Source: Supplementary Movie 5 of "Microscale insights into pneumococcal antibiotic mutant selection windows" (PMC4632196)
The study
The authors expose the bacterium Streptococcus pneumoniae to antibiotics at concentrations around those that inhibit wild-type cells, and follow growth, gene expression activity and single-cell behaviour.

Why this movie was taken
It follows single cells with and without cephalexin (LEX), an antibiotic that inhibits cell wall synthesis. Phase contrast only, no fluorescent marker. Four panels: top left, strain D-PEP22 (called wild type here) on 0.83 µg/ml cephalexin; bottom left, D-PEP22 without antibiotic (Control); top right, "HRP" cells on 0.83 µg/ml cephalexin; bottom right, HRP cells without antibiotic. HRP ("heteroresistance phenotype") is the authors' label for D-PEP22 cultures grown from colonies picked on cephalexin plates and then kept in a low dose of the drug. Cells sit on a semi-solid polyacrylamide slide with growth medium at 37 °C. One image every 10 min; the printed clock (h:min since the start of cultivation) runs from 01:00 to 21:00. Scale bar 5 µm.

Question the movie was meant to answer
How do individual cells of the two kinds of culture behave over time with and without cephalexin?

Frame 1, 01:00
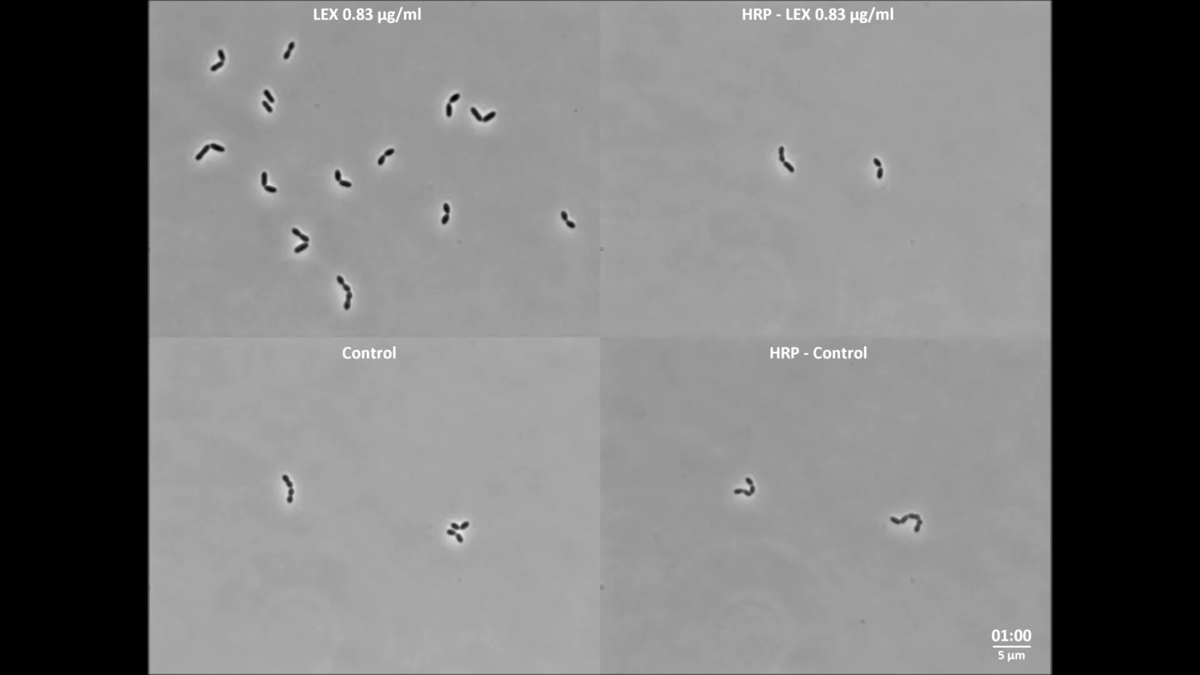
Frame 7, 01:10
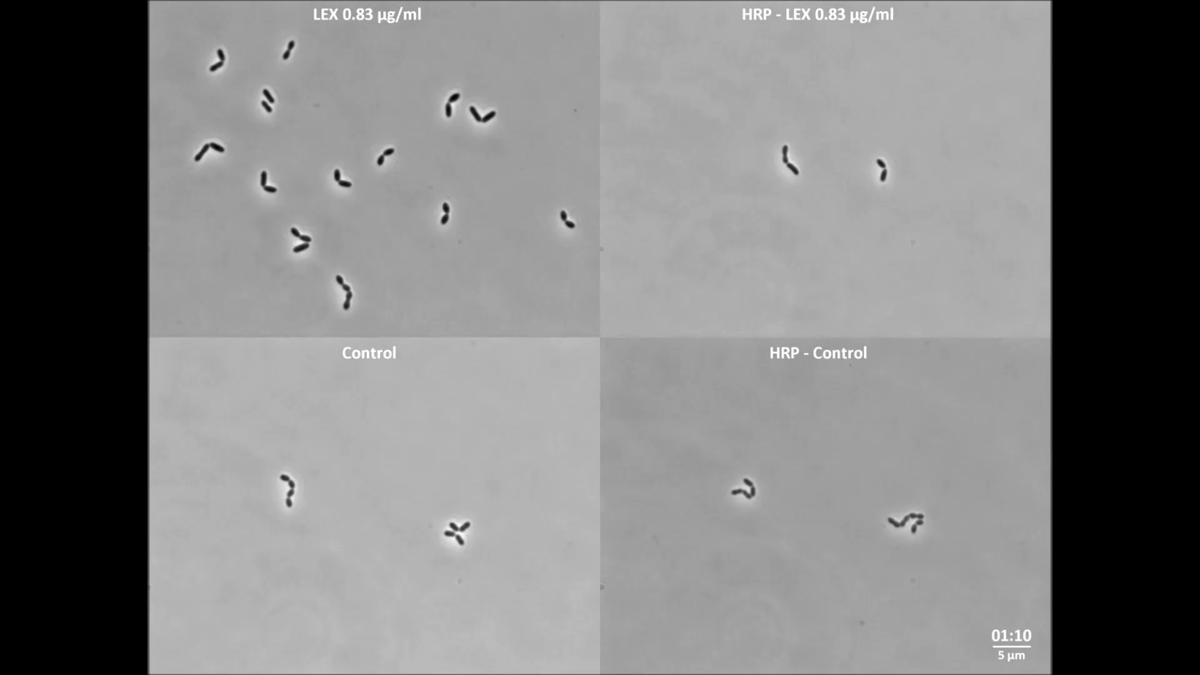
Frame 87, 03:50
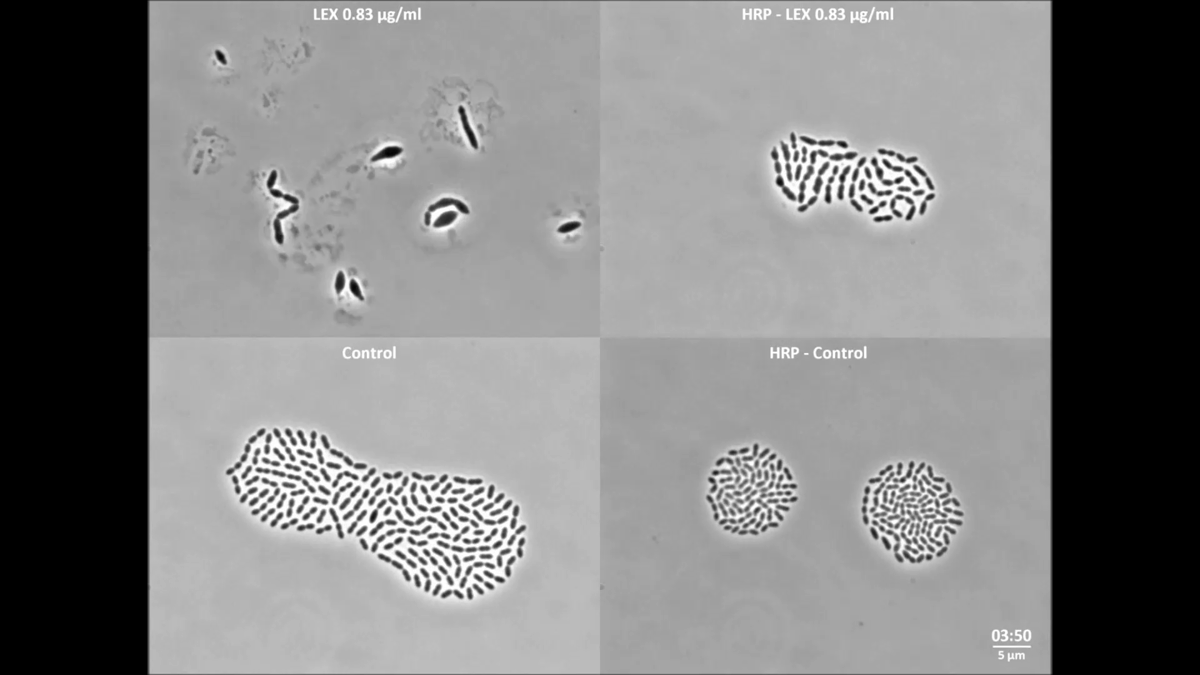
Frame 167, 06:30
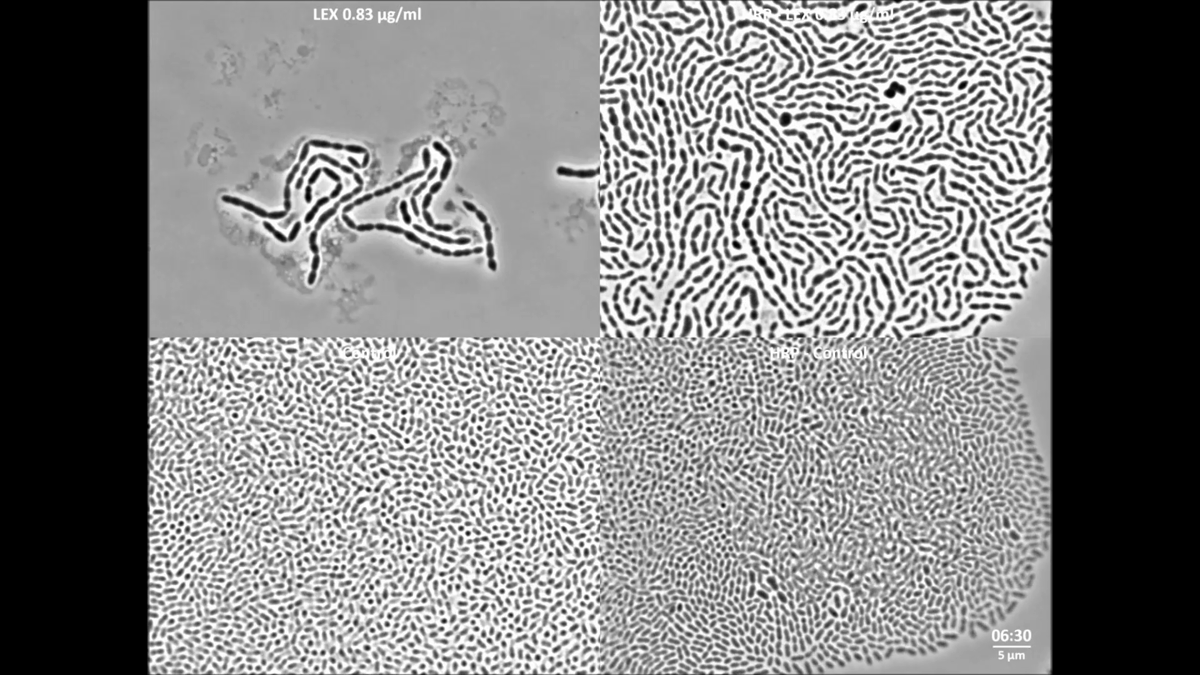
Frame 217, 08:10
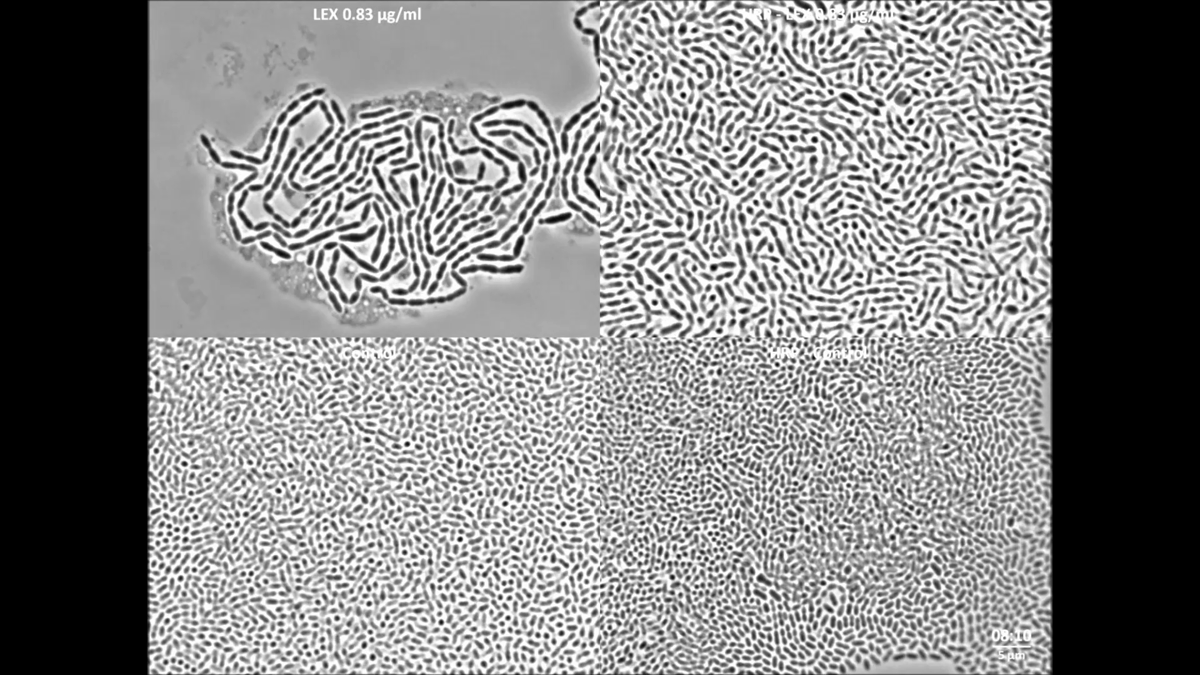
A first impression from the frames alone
Touching sisters take opposite fates while sharing one environment. Seen: one cell of a pair constricts and curves around its partner, which swells into a smooth spindle and then becomes a pale round ghost at about 04:00 to 04:20. The constricting cell founds a chain. Inference: the drug dose is nearly identical for touching cells, so the difference should lie in unequal inheritance or timing of the division machinery, such as cell-cycle stage, PBP2x amount or old versus new wall. The commitment point appears to fall before visible swelling.

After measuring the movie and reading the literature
One of two touching bacteria survives antibiotic
In one touching pair of pneumococci on cephalexin, one cell swells and bursts while its neighbour starts dividing into a chain; but only 2 of 24 paired starting cells leave survivors, so such split fates (2 of 12 pairs) are what chance gives, and the pale round ghost the first reader assigned to this pair came from a different cell.

The proposed cause, unequal division machinery, cannot be tested here: there is no PBP2x, FtsZ, pole-age or cell-cycle marker, and only 2 of 24 paired starting cells leave survivors.

What is seen is one central pair that splits in fate. Its cells look alike until 01:50 at three thresholds. The lower swells, to 7.8 px against 6.2 px at 02:20 and 11.4 px by 03:50, and bursts before 04:00. The upper elongates from 03:00, constricts, bends round its partner and founds a chain.

Two details of the first account fail. The pale round ghost arises about 60 px away from a spindle of another pair; this partner leaves only faint irregular debris. And the chain is not safe throughout, as one thick segment lyses at 04:30-04:40.

Are opposed fates special? Of 12 two-cell starts, 10 lost both cells, 2 were split, none kept both. Chance puts two survivors in different pairs 96% of the time, and lysis times in the 10 dead pairs are neither more opposed than shuffled nor detectably correlated. The test is weak, so a sister effect is unneeded but not excluded. In the first reader's favour, the other surviving cluster contains sisters whose division is seen near 01:20, nearly equal in area (42 and 41 px2), and these too split: one survives, one is gone by 03:50.

Shape is a poor guide. The wider sister at 02:20 lysed first in 7 of 10 non-tied pairs, which is compatible with chance; in two pairs the long constricting sister died first.

Growth: the central survivor's doubling time fell from 70 to 31-32 min near 03:00, and the other survivor's from about 68 to 31 min near 02:00. But two doomed cells in another pair also sped up, to 44-49 min, and narrowing after mild swelling occurred in only one of the two survivors. A late switch is therefore a suggestion. Commitment before visible swelling is not shown.

Other movies add little: kinship is unreadable on ampicillin, and in the capsule mutant 2 of 3 clusters die whole, as Supplementary Fig. 10 also shows.

The paper reports mostly lysis with rare outgrowth and bursting above a critical size; Fig. 3e follows the other survivor. Sister divergence under antibiotic is known, with lineage statistics, in E. coli on streptomycin (PMC3527273).

Conclusion: a real but ordinary event, with a misassigned ghost and an untested mechanism.

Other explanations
Unequal inheritance or cell-cycle timing (first reader): about 15%, untested. For: touching cells, fates differ; the L sisters differ in width when first resolved (5.1 vs 4.5 px, survivor wider). Against: the central pair is symmetric until about 02:00; no excess of opposed fates.
Swelling decides fate: about 7% as a rule. At 02:20 the wider sister lyses first in 7 of 10 non-tied pairs (B, C, E, I, J, K, L) and the narrower in 3 (A, D, G); F and H tie. A sign test gives P about 0.34 two-sided; A and C differ by 0.2 px or less. So a weak tendency is possible and not shown. Counterexamples: constricting sisters of A and D lyse first (03:00 vs 05:00; 03:30 vs 03:40); G's spindle outlives its small sister (04:00 vs 03:20); survivor L top is among the wider cells at 01:50 (5.8 px).
Commitment before visible swelling: not shown; swelling is seen by about 02:00-02:20, before the survivor's speed-up at 03:00. A hidden earlier commitment is not excluded.
Local drug or debris effects: about 3%, not measured.
Artefact: the burst and chain are not splice or repeat artefacts; only the ghost assignment is wrong.

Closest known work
Nearest opened: PMC3527273 (opened): sibling E. coli under low streptomycin diverge, some sub-lineages dying and others surviving in one micro-colony in a uniform environment; 12 of 15 pre-stress sister nodes differ in their progeny. Same kind of result with lineage statistics; differs in species and drug, and shows predisposition. What is left as new: only pneumococcal examples on cephalexin, without mechanism.
PMC4632196 (source, opened): same movie, same lysis or outgrowth; sisters not scored.
PMC8151439 (opened): mycobacterial sisters of unequal size differ in antibiotic susceptibility; here the central pair is equal at first.
PMC5847335 (abstract opening only): stochastic clearance by bactericidal drugs.
PMC10333910, PMC8372035 (abstract openings only): single-cell beta-lactam lysis, shape and filamentation.
No pneumococcal sister-fate study surfaced; searches cover open titles and abstracts only.

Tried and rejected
Round ghost as this partner's remains: rejected, wrong cell. Excess of opposed sister fates: unneeded, P=0.957 under chance. Lysis-time correlation in 10 pairs: none detectable. Speed-up as a survivor-only mark: weakened, doomed F cells speed up too. Thicken-then-narrow as a recovery mark: 1 of 2; L top thickens 5.1 to 6.4 px without narrowing before it divides. Wider sister dies first: 7 of 10, not significant. Universal bursting width: not supported; A's rod bursts soon after measuring about 6.2 px, this pair's partner reached 11.4 px. Automatic scale-bar reading gave nothing, so sizes stay in pixels; watershed splits make single areas uncertain by several percent.

